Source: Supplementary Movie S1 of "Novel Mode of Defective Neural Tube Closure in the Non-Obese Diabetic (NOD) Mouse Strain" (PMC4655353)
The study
The authors examine how maternal diabetes affects mouse embryos around gastrulation and neurulation, comparing embryos from diabetic and normoglycemic pregnancies by imaging, gene expression profiling, histology and explant culture. In the explant assay, pieces of posterior embryonic tissue are cultured in medium with fetal calf serum on a supportive matrix, and cells can move outward from the piece.

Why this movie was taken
It is part of the check on what the explant culture conditions support. It appears to show a primitive streak explant from an E7.5 embryo of a normal (non-diabetic) NOD pregnancy, the untreated control situation. Single panel, greyscale, apparently phase contrast, with no fluorescent marker, so brightness does not report any molecule. The file has 100 frames of 512 by 512 pixels. The time in culture, frame interval, playback speed and scale are not given with the movie, and no clock or scale bar is visible in the frames supplied.

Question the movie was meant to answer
What do the cells and tissue of a normal explant do under these culture conditions, and does any region behave differently from the rest?

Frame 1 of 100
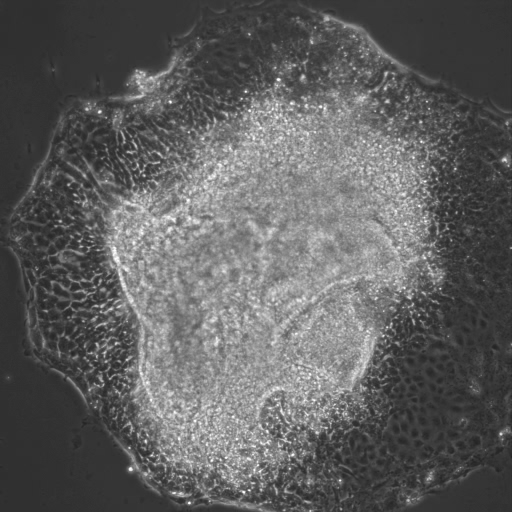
This is a piece of mouse embryo taken at the primitive streak, where epiblast cells normally lose their epithelial junctions, ingress and migrate away as mesoderm, driven by FGF, Wnt and Nodal signalling. In explant culture, the matrix gives integrins something to grip and serum supplies growth and survival factors, so cells can crawl out of the piece. The movie tests what normal tissue does under these conditions: whether it spreads, stays healthy or differentiates, and whether one region behaves unlike the rest.

The explant has already attached and spread before filming begins. A thick, multilayered core scatters too much light for single cells to be resolved, and its smooth, sharp borders and internal folds suggest that some of it remains organised as epithelium. Around it, cells have moved out as a thin, cohesive sheet, with almost no single cells ahead of it. The sheet is not uniform: on one flank cells are broad, flat and polygonal, while elsewhere they are crowded or elongated, pointing outward from the core. Its margin bows inward between anchored points, as expected of an edge under actomyosin tension. Shape alone cannot assign these cells to mesoderm, endoderm or ectoderm, and one frame cannot show whether any part is moving.

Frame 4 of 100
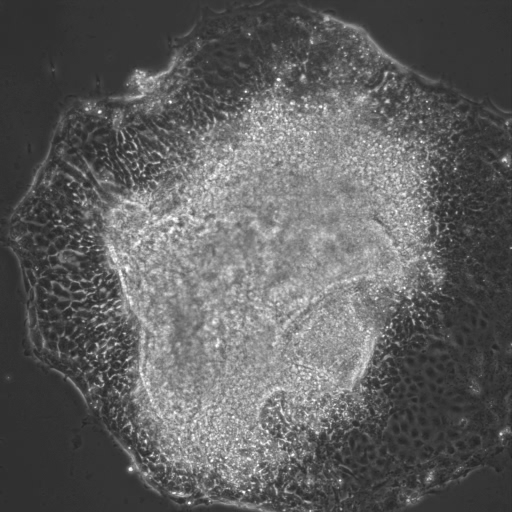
The core of the explant is deforming while most of the outgrowth holds still, so one region already behaves differently from the rest. Tissue inside the core spreads away from the corner where strand-like cells fan out into the sheet, by about 2% of the core's width. There the end of the core's long side border slips outward and loses its single sharp edge. The movement is fastest from frame 2 to 4 and has nearly run out by the fourth. The near end of the inner fold shifts too, about a third as far, and the strands and sheet cells touching the corner ease outward slightly. Cells farther out and the outer margin stay fixed, which rules out stage drift.

Crawling cells would be expected to alter the sheet's edge too, so a force generated or released within the core is more likely. Actomyosin tension in a folded epithelium could do this. So could newly differentiated cardiomyocytes, since the streak produces cardiac mesoderm, but that is a guess: one displacement is not a beat. Return and regular repetition would support it.

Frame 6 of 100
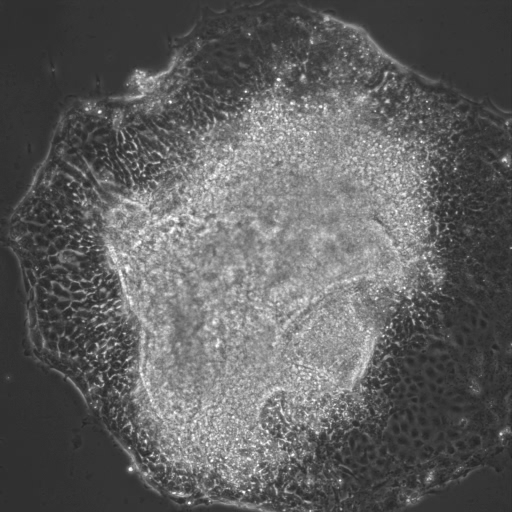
The core is settling: its tissue keeps creeping away from the strand-bearing corner, but ever more slowly. Only about a twentieth of the opening displacement is left by frame 6, compared with about a seventh at frame 4. The side border has almost stopped, while the strand-like cells at the corner are still easing back by a similarly small amount. The rest of the sheet and the outer margin hold their positions.

A fast movement that decays smoothly is what stretched, viscous tissue does when a pull on it is released, so the core may be relaxing passively. A single actomyosin-driven rearrangement that is running down would look similar, and these frames do not yet support a beat. Because the frame interval is unknown, the speed of the movement cannot decide between them. The stillness of the wider sheet says only that its cells advance too little to detect over this interval, not that they have stopped migrating.

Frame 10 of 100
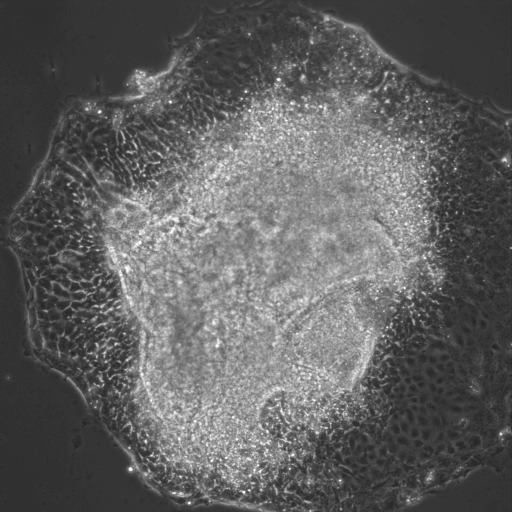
The core comes to rest, then just begins to move again. From frame 7 to 9 its border, inner tissue and fold lie still, in the spread shape reached after the opening movement. At frame 10 tissue alongside the long side border slips slightly toward the border's far end, by about a tenth of the opening displacement, while the corner and the strands beside it have not yet followed.

Continuous crawling or steady folding should add up over successive frames, so the pause makes the opening movement look like a brief episode that ended. That movement may itself have been a recoil: filming could have begun during a contraction, and this would then be the relaxed state. The small shift at frame 10 pulls tissue away from the corner, as if cells farther along the border had started to shorten, but one frame of slight movement cannot show what follows. A return to the frame 1 shape would favour contraction; continued stillness would count against it.

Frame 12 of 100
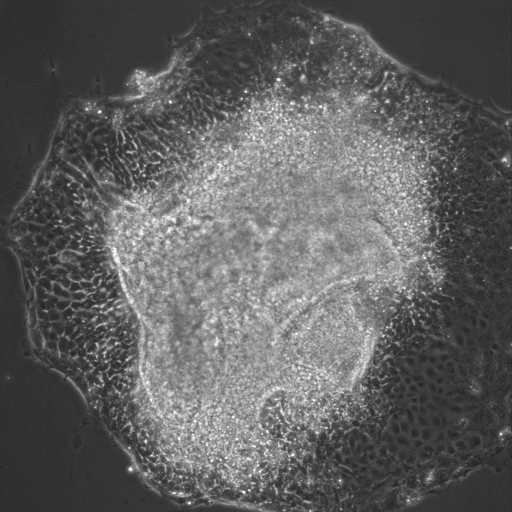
The core contracts again after its pause, so the opening movement was not a single rearrangement that simply finished. By frame 11 tissue has moved more than half the distance, and by frame 12 the whole of it, converging on the strand-bearing corner from well inside the core. Tissue just inside that corner is compressed by roughly a tenth of its area while tissue farther in is stretched, which is direct evidence that this state is the shortened one. The side border draws in to a single sharp edge, the corner turns granular where a rounded outline had been, and the fold's near end is pulled the same way. Nearby strands and sheet cells are tugged toward the corner, about a sixth as far; the rest of the sheet and the margin stay fixed, which argues against a stage or focus shift.

Return to the frame 1 shape is what contraction predicts. Movement, pause and renewed movement fit intermittent shortening, possibly by early cardiomyocytes, better than steady migration or folding. Pulsatile actomyosin or smooth muscle-like contraction could do the same, and one return does not establish a rhythm.

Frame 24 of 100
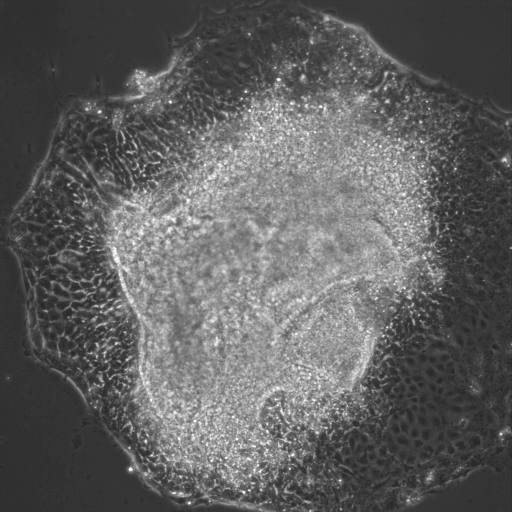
The core is contracting and relaxing repeatedly, which makes beating by early cardiomyocytes the best explanation, though no marker confirms it. Shortening peaks at frames 12 to 13, the tissue spreads back over the next three or four frames and rests until about 21. At 22 tissue along the side border slips toward the border's far end, at 23 the core is pulled strongly to the strand-bearing corner, and by 24 it has regained the frame 12 shape almost exactly. Shortening takes about one frame and relaxation two to three, a fast rise and slower decay as expected of muscle pulling on elastic tissue.

Such faithful return implies little net remodelling, whereas folding or migration would accumulate. Because a broad patch works together, its cells are probably coupled mechanically and, as in other embryonic heart tissue, electrically through gap junctions. The strands and sheet cells at the corner are tugged and released with the core; the rest of the sheet and the margin are unchanged. With the frame interval unknown no rate in seconds can be given, and smooth muscle-like contraction remains possible.

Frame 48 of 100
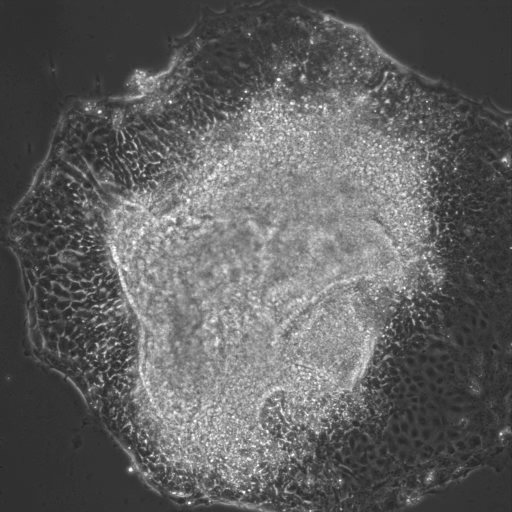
The core is beating with a steady rhythm, and its tissue has come through the interval unchanged. It shortens fully at frames 35 to 36, is already relaxing at 37, rests from about 40 to 43, stirs again at 44 to 45 and is fully shortened at 47. Frame 48 is just past that peak.

With the contractions near frames 12 and 24, this puts beats 11 to 12 frames apart, a rhythm in frames though not in seconds. Each one starts the same way: tissue along the side border shortens first, drawing its neighbours away from the strand-bearing corner, and within about a frame the compression moves up to the corner itself. A contraction that travels across the tissue, on time every time, points to a pacemaker and cell-to-cell conduction. In the mouse cardiac crescent, calcium transients spread across the tissue as beating begins (PMC5059139); the same is probable here. Gut smooth muscle is less likely, since its fibres first appear at E12.5 (PMC11458798), but the time in culture is unknown. The sheet moves only where it meets the corner, and the outgrowth is not visibly reshaped.

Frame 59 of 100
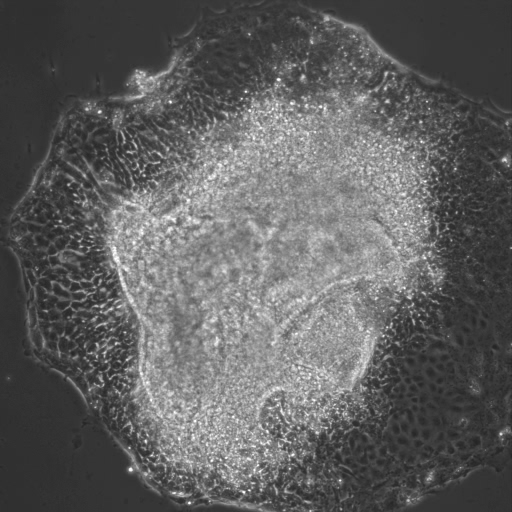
The core completes one more cycle on schedule, and its tissue comes through unaltered. It relaxes through frames 49 and 50, when the rounded outline reappears at the corner, and rests from about 52 to 55. At 56 tissue along the side border starts to shorten, by 57 most of the core is being drawn to the strand-bearing corner, and the contraction is full at 58 and still held at 59. That is the same spacing as before, so the pacemaker activity, probably in early cardiomyocytes, shows no sign of slowing or failing.

The same texture returns to the same places, so the cells are neither visibly losing their attachments nor rearranging. The side border moves clearly only at its corner end; its middle and far end hardly shift while the tissue beside them does. The strands and sheet cells at the corner give a little with each pull, but the displacement fades to nothing within a short distance, and the rest of the sheet stays still. Adhesion to the matrix and compliant tissue around the contractile zone probably absorb the load.

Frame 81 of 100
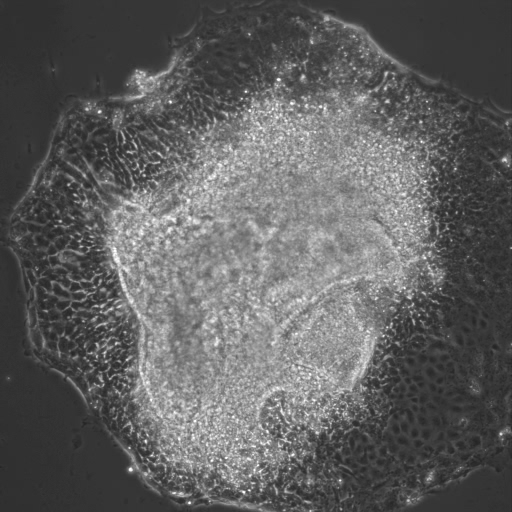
The core keeps beating without visible fatigue or remodelling, so its contractile cells and their pacemaker remain functional through these cycles. It relaxes from frame 60, rests to about 66, contracts again by 70, relaxes from 71 to 73 and rests to 78; tissue along the side border stirs at 79 and contraction is full at 81. The pull is as large as in earlier beats and the spacing, 11 to 12 frames, is the same.

The corner end of the side border is displaced outward and broken at rest, then drawn inward into one smooth edge when the core shortens. Its middle and far end hold almost still, which suggests stronger anchorage there or distance from the strongest shortening. Strands and sheet cells at the corner are tugged inward and let go with each beat, so some force does reach the outgrowth. The outer margin has not visibly advanced or retracted, and the sheet has not shed cells. Cardiomyocytes remain the likeliest source, without a marker to prove it.

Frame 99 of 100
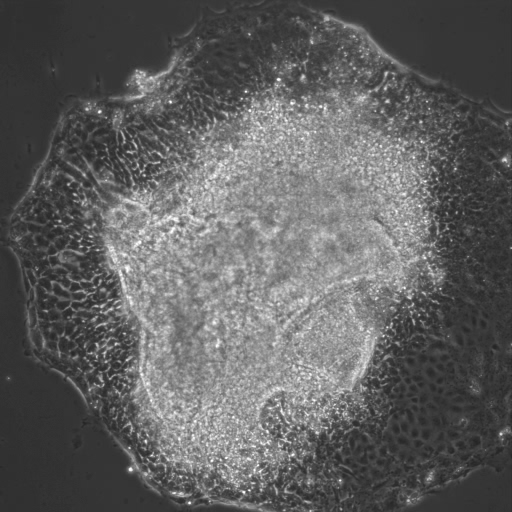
The core has beaten once more and now rests, its contractile tissue recovering elastically. It relaxes after frame 82 and rests to about 90. At 91 tissue along the side border begins to shorten, at 92 the core is pulled to the strand-bearing corner, and shortening is full at 93, with the corner granular and the border drawn into one smooth edge. Relaxation is well advanced at 95 and nearly complete at 96, and by 99 every part of the core lies where it did at frame 9. In cardiomyocytes, sarcomeres relax as calcium is cleared from the cytoplasm; that is probable here, though no marker shows it. In the mouse cardiac crescent the transients do not need release from internal stores (PMC5059139), so channels and exchangers in the surface membrane may do most of the work.

The sheet away from the corner and the margin remain still, but if the core beats at the 30 to 60 per minute of the early mouse heart (PMC5059139), the movie spans only about 8 to 17 seconds, too brief to judge migration. Normal explants can therefore sustain a local contractile region in this culture. Ventricular progenitors leave the streak before E7.5, but outflow and atrial progenitors leave around then (PMC8158918), so the beating cells could come from the streak itself or from mesoderm included beside it.

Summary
The explant works as two mechanically different tissues: a thick core containing a rhythmic contractile domain, and a thin, cohesive outgrowth held to the matrix. The core is shortened at frame 1, relaxes by about frame 4 to 6, then is fully shortened near frames 12, 24, 36, 47, 58, 70, 81 and 93, about 11.5 frames apart throughout. Each shortening lasts 3 to 4 frames, rising in about one frame and relaxing over two to three, followed by a longer rest. Tissue converges on the corner where strand-like cells fan out, moving up to about 2% of the core's width; the area just inside the corner is compressed by roughly a tenth and tissue beyond it is stretched. Each beat begins along the long side border and reaches the corner about a frame later, so the contraction travels, as expected of coupled cells. In the early mouse heart, calcium transients spread in this way and trigger shortening (PMC5059139); that is the probable mechanism here, though unmarked. Sheet cells and strands touching the corner are tugged slightly with each beat; all others, and the margin, stay in place from frame 1 to 99. Frame timing is unknown, so no beat rate in seconds can be given.

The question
Partly answered. One region clearly behaves differently: the part of the core nearest the strand-bearing corner contracts rhythmically, while the outgrowth is at most pulled passively beside it. Frames 1, 24 and 59 show the shortened state, frames 9 and 99 the resting state. Normal tissue in this culture can therefore attach, spread and sustain a contractile region. Cardiomyocytes are the likeliest source, but their identity is not proven. The movie does not show how cells left the explant, because spreading came before filming and no advance is visible. One explant cannot show how common beating is.

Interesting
First, a posterior explant contains probable heart muscle. Ventricular progenitors leave the streak before E7.5, but outflow and atrial progenitors leave at about that stage, and some of these late cells become cardiomyocytes early (PMC8158918). The beating cells could therefore come from the streak itself or from adjacent mesoderm, with serum and matrix allowing differentiation. I am fairly confident of contractile muscle, unsure of its origin. Labelling cells still in the streak at dissection with inducible T-CreERT2, plus Nkx2-5 and cardiac troponin T staining over time, would test this.

Second, the spacing varies by less than a frame and every beat starts in the same place, along the side border, while the strongest shortening comes later at the corner. I am confident of the order and regularity; that one pacemaker site drives it is likely but inferred from movement. Timed calcium imaging could locate where each wave starts; blocking HCN channels, L-type calcium channels or gap junctions would separate pacemaking, triggering and spread.

Third, movement fades quickly away from the contractile zone: the far part of the core barely shifts, and the sheet follows only at the corner, about a sixth as far. Firm adhesion or compliant intervening tissue could absorb the load; I am confident of the pattern, not the cause. Traction force microscopy and laser cuts between core and sheet would distinguish them.

